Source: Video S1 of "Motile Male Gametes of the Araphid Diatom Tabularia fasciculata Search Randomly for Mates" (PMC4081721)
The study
The authors mix compatible clones of the marine araphid diatom Tabularia fasciculata in culture wells to induce sexual reproduction, then film and track the free, non-flagellated male gametes with or without a receptive female gamete nearby, to study how they search for a mate.

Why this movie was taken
It is an example of the female-absent condition, meaning no unfertilised female gamete or gametangium in the larger 10x field of view. Live cells, about 48 h after mixing, seen by inverted light microscope with a 20x objective and colour camera; no fluorescent marker, colours are those of the cells. The red circle is an overlay marking the starting position of the tracked male gamete (male gametes average about 11 µm across). The other cells are not labelled. The original has 50 frames, 15 s apart, about 12.5 min in total; this copy has 13 frames, so its exact frame spacing is unsure. No clock is printed. Scale bar 50 µm.

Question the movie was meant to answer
How, if at all, does the marked male gamete behave over time when no receptive female is present, and what do other cells in the field do?

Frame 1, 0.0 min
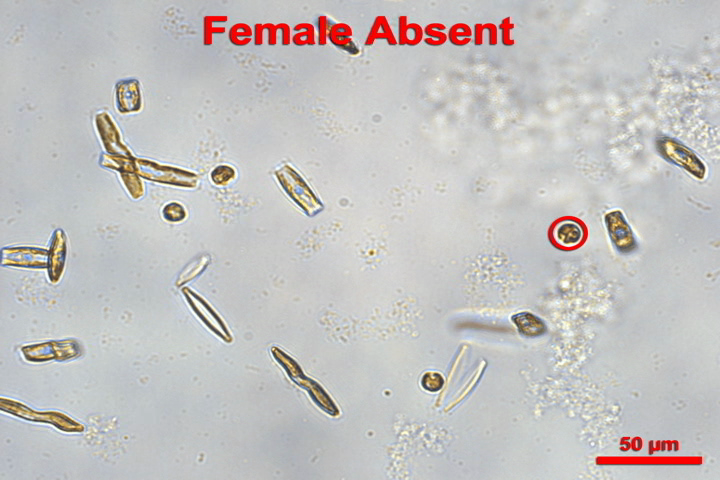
Sex is under way in this well, where male gametes of *Tabularia fasciculata* must reach a mate without flagella. Vegetative diatom cells are diploid and live inside rigid two-part silica walls. As an araphid species, *Tabularia* also lacks the raphe slit that other pennates use to glide. In this group, meiosis in compatible clones is known to produce male gametes that leave their wall, while the female's gametes stay with hers. Fusion gives a zygote that grows into an auxospore, restoring the cell size lost over repeated divisions.

The marked gamete is a wall-free sphere about 11 µm across, packed with lobed plastids, and no surface projections can be resolved. Three other rounded, pigmented cells of similar size are probably gametes too, although they are unlabelled. One lies beside a pair of clear, empty valves, perhaps the shell it came from, though a dead cell would leave the same remains. Most other cells are still walled and pigmented, seen in valve or girdle view, and some lie in contact with one another.

With no receptive female in the wider field, the film asks whether the male moves by itself. The walled cells and debris serve as a built-in control, since drift would carry neighbours along together, whereas active movement should displace a gamete relative to them.

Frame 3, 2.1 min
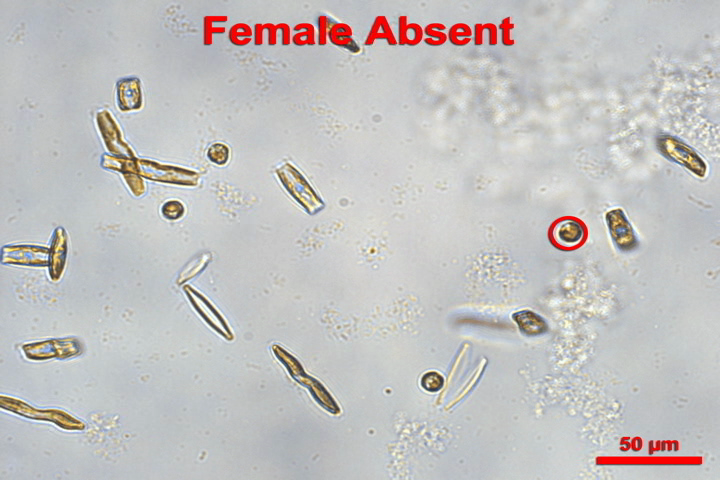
An unlabelled gamete beside the crossed walled cells now moves by itself, which supports its identity as a male. It stays nearly in place for the first minute, then travels about 10 µm in the next, almost one body diameter, leaving behind the granular patch it lay against. Neighbouring walled cells and debris shift together by only about 1 µm, so bulk flow is unlikely. Brownian motion would typically carry an 11 µm sphere about 3 µm in a minute, so this step is probably active. In this species and related diatoms, male gametes are known to move by extending and retracting thin cytoplasmic projections (PMC5676960); none is resolved here.

The marked gamete shifts slightly and returns, ending near its start. Its plastid pattern changes from a lobed cross to a lopsided mass, suggesting that it turns in place, although thermal rotation, plastid rearrangement or slight refocusing could contribute. The other two rounded cells also barely travel, so movement is intermittent or differs between cells.

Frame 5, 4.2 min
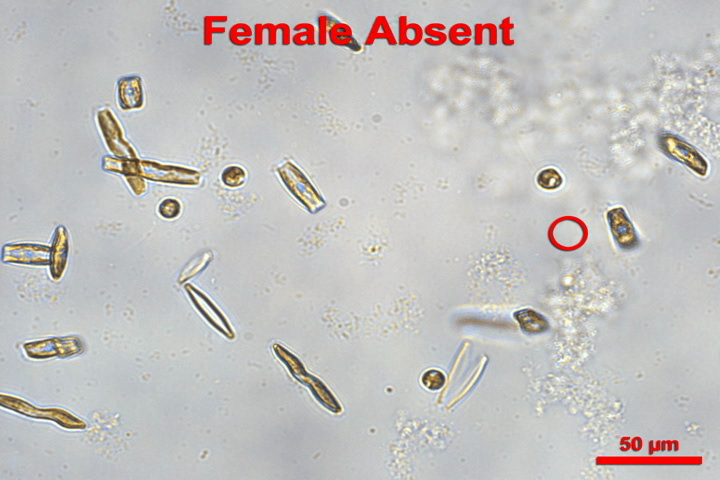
The marked gamete now travels on its own, in one quick excursion followed by a stop, and shows a likely motility organ. Within the first minute it ends about 29 µm from its start, over two and a half body diameters, then holds that position for the second. At 4.2 min a faint thread, roughly 20 µm long, points onward along the line it has just travelled. The pale gap between its plastids shifts while it is parked, so it may still be turning, though refocusing could add to this.

The gamete near the crossed walled cells shows the same burst and pause, moving about 15 µm back to the edge of the granular patch it had left. The two cells head in nearly opposite directions while walled cells shift by only about 1 µm, which argues strongly against shared flow; the marked cell's distance also far exceeds Brownian motion. The other two rounded cells barely travel, yet the one below the crossed cells also has a fine thread at 4.2 min, roughly 25 µm long, so a parked cell need not be inert.

A thread that sticks, shortens and lets go could produce such jumps, but neither sticking nor shortening is seen. The marked gamete leaves its nearest walled neighbour for open ground, consistent with searching without a female cue.

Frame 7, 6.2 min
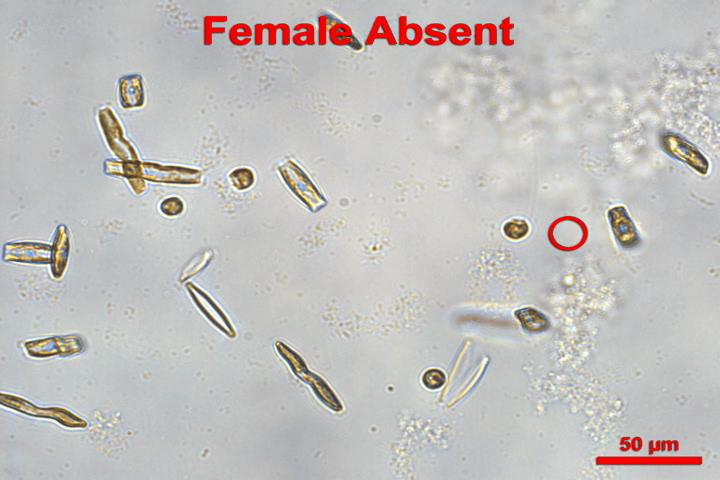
The marked gamete now holds a thread on its opposite side: at 5.2 min, while it is almost parked, a fine thread roughly 20 µm long runs toward the near end of its walled neighbour, and the cell body looks slightly angular, as if under tension. A minute earlier its thread pointed away from that cell, so it probably withdraws one thread and extends another in a new direction.

The gamete moves only about 3 µm in that minute, toward the threaded side but within Brownian range. It then travels about 31 µm in the next, away from that side and back toward its starting level, while walled cells shift by about 1 µm. Pulling on that thread could not drive this step, so it probably let go and another, unseen projection took over. At 6.2 min a long faint line, perhaps a doubled or blurred thread of roughly 40 µm, runs from beside the gamete across open ground. Attachment and retraction remain inferred.

This sharp turn gives long travel but no net gain, leaving the cell about 27 µm from its start, consistent with undirected search. The gamete near the crossed cells makes only smaller shifts; the other two barely move.

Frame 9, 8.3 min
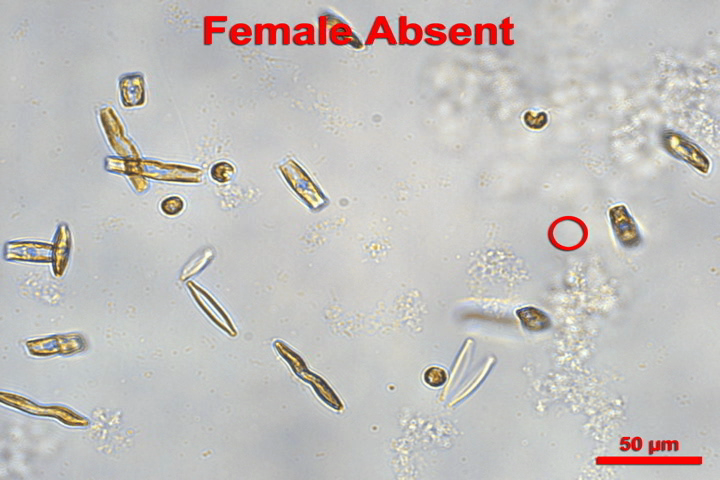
The marked gamete makes its longest jump so far, and this one supports a thread-driven mechanism. It travels about 52 µm, nearly five body diameters, by 7.3 min, then only about 6 µm more in the next minute. Walled neighbours shift by about 1 µm, so flow cannot explain it.

The faint line at 6.2 min ran from beside the gamete toward the spot it occupies a minute later, so it probably lay ahead of the cell. The likeliest reading is that a long projection stuck to the substrate and shortened, reeling the cell in, although attachment and shortening are not seen directly. In another araphid, Pseudostaurosira, male gametes draw in sticky, microtubule-based threads that can reach 84 µm (PMC3202595), so the length is plausible.

The gamete now sits about 60 µm from its start, near debris rather than any obvious mate, after a jump that nearly reverses its previous heading. Such changes of heading fit undirected search, which samples new ground. The gamete near the crossed cells creeps about 10 µm back toward the end of one of them, and at 8.3 min a fine curved line, over 50 µm long, runs outward from near that end. It could be this gamete's thread, but its base is not resolved. The other two rounded cells barely travel.

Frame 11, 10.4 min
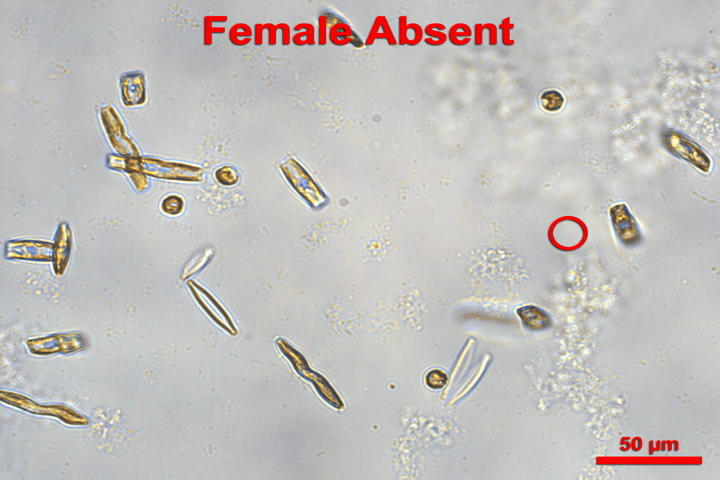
The marked gamete drops into a slow phase after its long jump, moving about 9 µm in the first minute and only about 4 µm in the next. The first step still exceeds the roughly 3 µm expected from Brownian motion, while the second could be largely thermal. Walled neighbours shift by about 1 µm. No thread is resolved, so this may be a pause between attachments, or pulling by projections too fine to see.

The cell body also turns: the pale gap between its plastids goes from a notch at the edge to a central spot, then to one side. Thermal rotation of a cell this size would typically be a few tens of degrees per minute, so part of this turning is probably active, although plastids could also rearrange. In Pseudostaurosira, gametes spin as they reel in a thread (PMC3202595), but no thread is seen to be taken in here.

The gamete ends about 68 µm from its start, still with no evident mate, so slow phases can add net distance too. The gamete near the crossed cells moves about 5 µm back onto the granular patch and then stays, a step only slightly beyond Brownian range; the other two remain parked.

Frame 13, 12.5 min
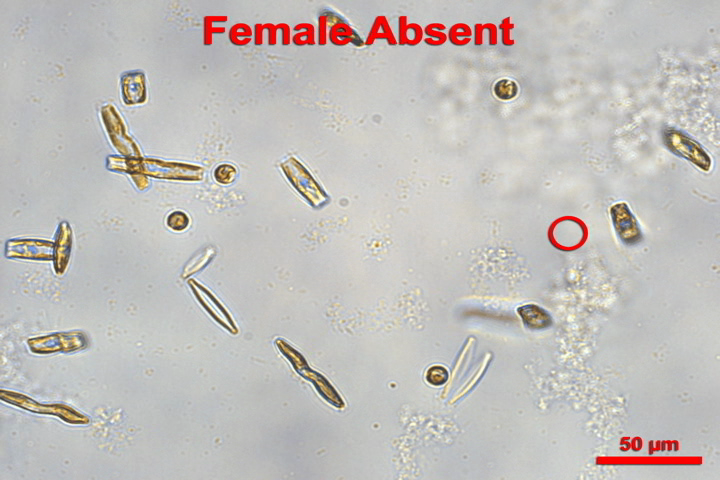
The marked gamete goes back to searching after its pause: it holds within about 1 µm for the first minute, then jumps about 24 µm in the next, in nearly the opposite direction to its slow creep. No thread is resolved now, so a thread pulling this jump remains an inference, but walled neighbours shift by only about 1 µm, which again rules out flow. A pause therefore need not mean the cell is spent or stuck.

The gamete below the crossed walled cells, parked until now but with a thread at 4.2 min, moves about 12 µm and then about 5 µm partly back. This supports intermittent activity over the idea that it was simply immotile, and strengthens its identity as a male. The other two rounded cells stay put.

The marked gamete ends about 80 µm from its start, after at least 165 µm of travel summed minute by minute. Bursts, pauses and turns without a female fit undirected search, though one track cannot prove randomness or show how a female would change it.

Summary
*Tabularia* male gametes lack flagella and a wall, yet must reach a mate. Here the marked gamete travels alone by bursts and pauses. It stays near its start until 2.1 min, lies about 29 µm away by 3.1 min, then holds until 4.2 min. After a near-pause at 5.2 min, it moves about 31 µm by 6.2 min, at a sharp angle to its first jump. Its longest step, about 52 µm, follows by 7.3 min and nearly reverses that heading. It then slows, pauses to 11.5 min and jumps about 24 µm, ending roughly 80 µm from its start.

Walled cells drift together by only about 5 µm over the whole movie, so flow cannot explain this track. A fine thread lies ahead of the marked gamete at 4.2 min, one on its opposite side at 5.2 min, and a longer line leads toward its next position at 6.2 min. These suggest projections that attach and shorten, but that cycle is inferred.

Two unlabelled gametes near the crossed cells also move, one intermittently from 1 to 9 min. The other is parked, though it has a thread at 4.2 min, and travels only after 10.4 min. The gamete beside empty valves never leaves them.

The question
The movie answers the question clearly for this one cell: without a receptive female, the marked male still moves, in bursts, pauses and changes of heading. The frames at 0.0, 4.2, 6.2, 10.4 and 12.5 min show it, with the sharp turn at 6.2 min and the long relocation by 10.4 min. Walled cells are the control: they show only slow shared drift, while other gametes move less, at different times, or not at all.

The movie only partly shows how males search. Undirected search fits, but one track sampled about once a minute cannot establish randomness. In the paired female-present movie, the marked male waits about half the time, then advances some 70 µm with little turning; one cell per condition cannot show that the female causes the difference.

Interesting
1. The gamete may reel itself along a thread. The line at 6.2 min points toward its position a minute later, but the 6.2 min step follows neither earlier thread. I am fairly sure that projections contribute, less sure that they shorten. In *Pseudostaurosira*, threads contain microtubules and are reeled in by spinning (PMC3202595). Faster, high-magnification imaging with a membrane dye, plus actin and microtubule inhibitors, would test this.

2. Gametes differ in when they move. One stays nearly parked until after 10.4 min despite a thread at 4.2 min, so having a thread is not enough to travel. Another never leaves the empty valves. They could differ in maturity, adhesion or health, or the last may still be held by its old shell. The difference is clear, its cause a guess. Following gametes from release with a viability dye would separate these possibilities.

3. The marked gamete stays sharp at 10.4 and 12.5 min while debris around it is blurred, so it probably keeps to one plane, perhaps the well floor. Sinking alone could also hold it there, so I am only moderately sure that adhesion matters. Z-stacks and non-adhesive coatings would test whether movement needs a surface.

